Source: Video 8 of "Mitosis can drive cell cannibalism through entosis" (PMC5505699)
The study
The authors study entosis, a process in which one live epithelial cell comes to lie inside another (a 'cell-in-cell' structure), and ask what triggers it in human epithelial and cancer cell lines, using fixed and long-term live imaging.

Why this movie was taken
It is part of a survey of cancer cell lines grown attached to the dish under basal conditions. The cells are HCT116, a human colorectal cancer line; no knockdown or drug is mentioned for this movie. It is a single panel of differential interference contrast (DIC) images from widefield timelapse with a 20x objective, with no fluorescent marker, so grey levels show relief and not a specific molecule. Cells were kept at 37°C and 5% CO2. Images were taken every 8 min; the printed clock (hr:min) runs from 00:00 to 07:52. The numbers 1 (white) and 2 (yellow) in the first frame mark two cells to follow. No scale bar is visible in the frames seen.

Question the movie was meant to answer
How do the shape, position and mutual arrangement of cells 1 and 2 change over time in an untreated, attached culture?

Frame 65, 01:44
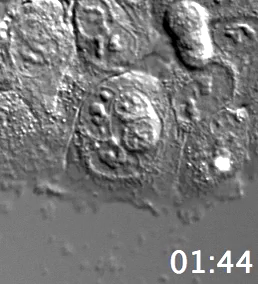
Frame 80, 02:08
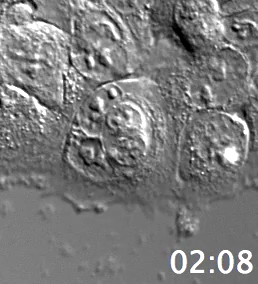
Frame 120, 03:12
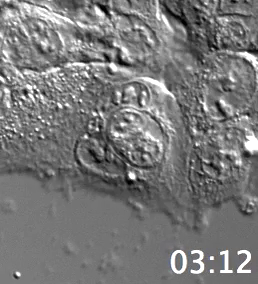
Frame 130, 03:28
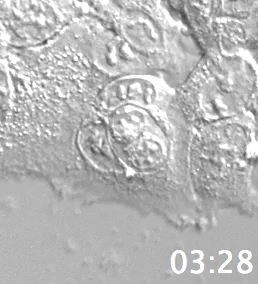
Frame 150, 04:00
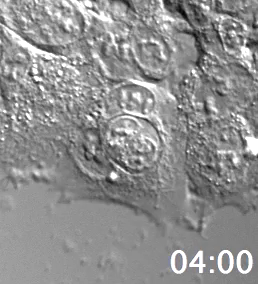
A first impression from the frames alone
The inner sister pair appears to turn progressively in one sense over about four hours. Seen: the line joining the two textured bodies runs roughly perpendicular to the free margin at 01:44 to 02:16 and is oblique by 03:12 to 04:16. It is nearly parallel to the margin at 04:56 and oblique the opposite way by 05:44. A smaller swing of about 25 degrees follows at 06:48 to 07:12. The notes treat these as separate rearrangements. The axis sequence fits a sustained turn well beyond a quarter turn, but sister identity is not tracked through blurred stages. Known: small epithelial doublets in matrix can rotate coherently. Inference: live inner cells may crawl along the vacuole wall, or host flows may turn them.

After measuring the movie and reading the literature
Swallowed sister cells swing round inside their host
In two of two cases where both daughters of a swallowed dividing cell lay side by side inside a neighbour, the pair swung round by about 110 to 140 degrees over roughly three hours without the host's nuclei turning along; whether the cells drive the turn or are simply pushed by the host's changing shape is untested, and the measurements lean towards pushing.

Tests first. The claim of a sustained turn needs sister tracking, a host reference, a persistence test, and a test against host shape. Persistence fails at the usual level over the whole main-movie record (net turn p 0.05-0.11) and passes only partly in a window chosen after the fact (p 0.015-0.07). Host shape does correlate with the axis. Nuclear tracking in depth and inhibitors cannot be tested here.

What is seen. A mitotic HCT116 cell divides while being engulfed, leaving two daughters in one vacuole. I picked both bodies in each of the real images (five copies each). The axis first drifts slightly clockwise, to -92 degrees at 168 min, then swings counter-clockwise with a pause at 184-232 min, passes horizontal near 304 min and reaches +38 at 344 min and about +60 at 376 min. That is 143 degrees in 200 min. Afterwards it only wobbles, including a backward swing. Blind picks agree within an SD of 9 degrees, with two near 20; texture registration gives a similar total but noisy steps.

The host body does not carry the pair: the line joining the two nuclei beside the vacuole turned 7 degrees while the pair turned 120, and earlier it turned the other way. Sisters could in principle swap in two defocused images, though the seam keeps its direction.

Repeat. Of five other movies opened, one has a comparable pair. In Video 2 it lies flat for an hour and then turns about 110 degrees in 2.5 hours beside a nucleus that holds its bearing. So 2 of 2 testable pairs turned. That both went counter-clockwise says nothing about handedness.

Cause, untested. The pair lies flatter when the free margin is close (rho -0.61) and vacuole shape follows the axis (0.91), favouring passive reorientation. Against it, step changes are uncorrelated and about 57 degrees of turn occurred in a nearly round vacuole. Active doublet rotation remains possible, but neither pair completes a turn.

Paper and literature. Figure 2b prints the Video 2 pair flat and later upright, and Figure 6b shows four stills of this movie; the passages read do not mention turning. Coherent rotation of epithelial groups is known. I found no report of it inside an entotic vacuole, after keyword-limited reading. What is left as new is modest: a measured reorientation of two engulfed sister pairs.

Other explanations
1. Active coherent doublet rotation (about 22%). For: net turn in a nearly round vacuole, similar rate in both pairs. Against: pause, stop, reverse wobble, opposite early drift, no complete turn in either pair, coupling to the free margin. No force, polarity or inhibitor data.
2. Undirected wandering that happened to net one way (about 20%; overlaps the passive reading). For: whole-record p 0.05-0.11 and a post hoc window. Against: 7 of 8 coarse steps share one sense; Video 2 repeats.
3. Sister swap in the defocused 352-360 min images (about 10%, affects only the last 20-40 deg). Against: seam direction is kept. Cannot be excluded without a nuclear label.
4. Whole-host rotation (about 5%). Against: host nuclear line turned 7 deg while the pair turned 120, and earlier turned the other way.
5. Artefact of duplicated frames, brightness change, drift or DIC shading (under 5%). Against: blind rotated and mirrored picks agree.

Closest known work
Nearest opened: PMC5505699 itself (passages and figures): same two pairs, reorientation of one visible in Figure 2b, no measurement found.
PMC5624876 (opened, keyword passages only): entosis stages in attached MCF7 and A431 by time-lapse; same process, no inner-cell rotation in the passages returned.
PMC9943890 (opened, keyword passages only): coherent angular motion of T84 colonies, and it reviews confinement and division as influences; same kind of motion, but on a dish and not inside a cell.
PMC9102690 (opened; no keyword match): entosis review.
PMC4686989 (not opened, search listing only): model of coherent angular rotation under confinement.
Rotation of free epithelial doublets and acini is recalled knowledge; no specific doublet paper was found by my searches.
Left as new: the measured axis turn of an engulfed sister pair relative to host nuclei, in 2 pairs.

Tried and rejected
Start at frame 65, four-hour duration, and the 06:48-07:12 swing as a continuation: all rejected. Whole-host rotation and display artefact: rejected. Registration for instantaneous speed: too noisy. Lag test of whether margin distance leads pair axis: correlation is flat from 0 to 3 steps (-0.58 to -0.63) and weaker when the axis leads (-0.50 to -0.04), compatible with geometry coming first but not causal. Not possible here: 3D nuclear tracking, inhibitor tests.

